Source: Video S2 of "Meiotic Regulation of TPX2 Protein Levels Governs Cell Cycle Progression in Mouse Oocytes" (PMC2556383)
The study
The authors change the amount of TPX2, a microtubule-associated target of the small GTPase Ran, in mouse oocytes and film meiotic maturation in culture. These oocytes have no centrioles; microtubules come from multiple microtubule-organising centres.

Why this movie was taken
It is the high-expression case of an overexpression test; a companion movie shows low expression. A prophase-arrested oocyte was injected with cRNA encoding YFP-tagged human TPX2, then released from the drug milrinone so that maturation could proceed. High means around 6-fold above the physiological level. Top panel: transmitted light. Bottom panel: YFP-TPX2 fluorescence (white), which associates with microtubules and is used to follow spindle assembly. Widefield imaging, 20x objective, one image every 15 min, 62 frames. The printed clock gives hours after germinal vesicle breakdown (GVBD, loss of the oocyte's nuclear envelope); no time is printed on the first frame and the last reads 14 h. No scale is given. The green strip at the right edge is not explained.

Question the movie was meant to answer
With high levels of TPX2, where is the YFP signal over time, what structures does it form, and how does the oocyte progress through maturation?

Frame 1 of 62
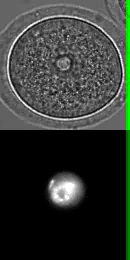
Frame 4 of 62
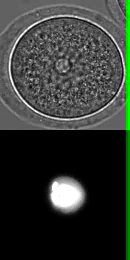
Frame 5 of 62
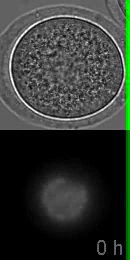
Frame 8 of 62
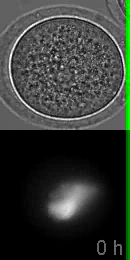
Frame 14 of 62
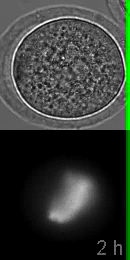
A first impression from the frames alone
Excess nuclear TPX2 separates into a dense and a dilute domain, and the dense one is lost by GVBD, like a condensate. Seen: YFP-TPX2 does not fill the nucleus evenly. Separate patches around the nucleolus enlarge and join into one dense off-centre domain, leaving a dimmer crescent of nucleoplasm on the other side. By the first frame after GVBD the domain is gone and a nearly flat cloud remains. Known: TPX2 can co-condense with tubulin in vitro. Inference: nuclear import may push the excess protein past a saturation point around the nucleolus or chromatin, and dilution or CDK1 phosphorylation at GVBD may then dissolve it. If so, the high-dose oocyte starts assembly from a condensed store that low-dose oocytes might lack. Caution: display saturation exaggerates the sharp border and the filling of the nucleolar hole. Chromatin binding would also give a perinucleolar pattern.

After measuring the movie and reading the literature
Excess TPX2 rims the nucleolus before nucleus opens
In one egg cell, before its nucleus opens, extra TPX2 brightens a rim and patches around the nucleolus in an arrangement like that of DNA in other eggs; the apparently growing dense drop is largely the same pattern getting brighter until the display clips, and a liquid-like condensate is not shown.

What the rim is made of cannot be tested here: this oocyte has no DNA or tubulin marker, no bleaching and no dose series. The pattern itself is seen in 1 of 1 high-dose oocyte, clearly in 1 of 2 other YFP movies with a prophase frame, and barely in the second.

In frame 1, before heavy clipping, YFP-TPX2 leaves a hole where transmitted light shows the nucleolus, is brightest in a rim around it, and adds patches, an off-centre mass and a streak at the nuclear edge. Published Fig 2C shows the same frame. That part of the first reader's account stands.

Growth and joining of patches is not established. Brightening frame 1 by 1.3 to 1.65 times, moving it slightly and clipping it reproduces the white area in frames 2-4 (277/419/476 v 308/414/468 pixels). The gain was fitted, so this shows sufficiency only. A mirror image fits worse in 2 of 3 frames and equally well in frame 3. A radial control failed. Frame 1 has no two-level histogram. The dim side brightens by two measures, but by a third it is flat between frames 1 and 2, as a condensate would predict.

Chromatin is the closest match. Histone-RFP before envelope breakdown shows a nucleolar rim, clumps and isolated spots in 2 of 2 movies, from other oocytes. Such a rim is standard in late germinal-vesicle oocytes, and some TPX2 is found on interphase chromatin in human cells. Against it: truncated TPX2 in S8 shows almost no rim (1.02/1.11), YFP falls off less sharply than histone, and YFP disperses at breakdown while histone does not.

A TPX2-tubulin droplet is less likely: tubulin-GFP is excluded from the control nucleus (Fig 4A) and importins oppose condensation in vitro. Microtubule seeding stays possible, since plant cells overexpressing TPX2 do this and tubulin is reported over condensed chromatin in late oocytes.

By frame 5 the domain is gone and a nearly flat cloud remains (CV 0.093, maximum 88). This takes one 15-min interval, and the nuclear pattern is lost in 2 of 2 other YFP movies. Envelope opening and dilution suffice; dissolution of a liquid is not shown.

The paper states germinal-vesicle accumulation and pictures the pattern without describing it. What is left as new is small: in one overexpressing mouse oocyte TPX2 rims the nucleolus, probably on chromatin.

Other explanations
1) TPX2 condensate (first reader), about 10%. For: TPX2 phase-separates with tubulin in vitro (PMC6959270, abstract); pattern lost at GVBD; dim-side pixels far from clipping 106 then 108 in frames 1-2. Against: no two-level histogram in frame 1, dim side rises by two other measures (glow confounds); growth is reproduced by gain alone; a rim also occurs unsaturated in S7; tubulin-GFP is dark in the control nucleus before GVBD (Fig 4A); importins inhibit TPX2 condensation in vitro (PMC8390506, abstract). Not excluded: clipping hides the dense domain in frames 2-4.
2) Microtubules or seeds in or on the nucleus, about 15%. For: overexpressed plant TPX2 makes nuclear patches, then microtubules near chromatin (PMC3808333); tubulin staining over condensed chromatin in late germinal-vesicle oocytes (PMC11503394). The peripheral streak could be this or a peripheral chromatin spot. Against: dark tubulin-GFP nucleus, not tested with excess TPX2.
3) Geometry and widefield blur alone, about 5%: cannot make the hole, rim patches and 122 v 233 asymmetry.
4) Binding to the nucleolar surface without DNA, or other, about 10%.
For GVBD loss: envelope opening with release and dilution suffices and also occurs in 2 of 2 other YFP movies. CDK1 phosphorylation is untested.

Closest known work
Nearest: PMC2556383 (source; opened): same frame in Fig 2C, nuclear accumulation stated. Left as new: only a description of the sub-nuclear pattern.
PMC4217740 (opened): TPX2 pool on interphase chromatin; overexpressed TPX2 mostly nuclear, alters DAPI pattern. Differs: human cancer cells, no perinucleolar rim in the passages read.
PMC3808333 (opened): overexpressed plant TPX2-GFP starts as nuclear dots and patches, then intranuclear/perinuclear microtubules. Differs: plant, microtubules shown.
PMC11503394 (opened): perinucleolar chromatin rim in mouse germinal vesicle, tubulin over condensed chromatin. TPX2 not seen in the passages read.
PMC6959270 (opened by keyword; relied on abstract): TPX2-tubulin co-condensates in vitro and in isolated cytosol; not a nuclear domain.
PMC8390506 (opened): importins inhibit TPX2 condensation in vitro.
PMC7072206, PMC9769001 (listed in a check, not opened): excess TPX2 in RPE-1 cells; TPX2 in mouse oocytes.

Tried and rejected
Mirror control: separates pattern from blob in frames 2 and 4, not 3. Radial-average control failed (NaN) twice, so a centred blob was not properly tested. Dim-side buffering test: mixed and confounded by glow and shrinking pixel numbers. Mass balance at GVBD: rejected because of black and white clipping. Automatic core segmentation of S7 frame 2 and S8 frame 3 not comparable, not used. Duplicate frames excluded for frames 1-5: mean difference between successive frames 8-15.

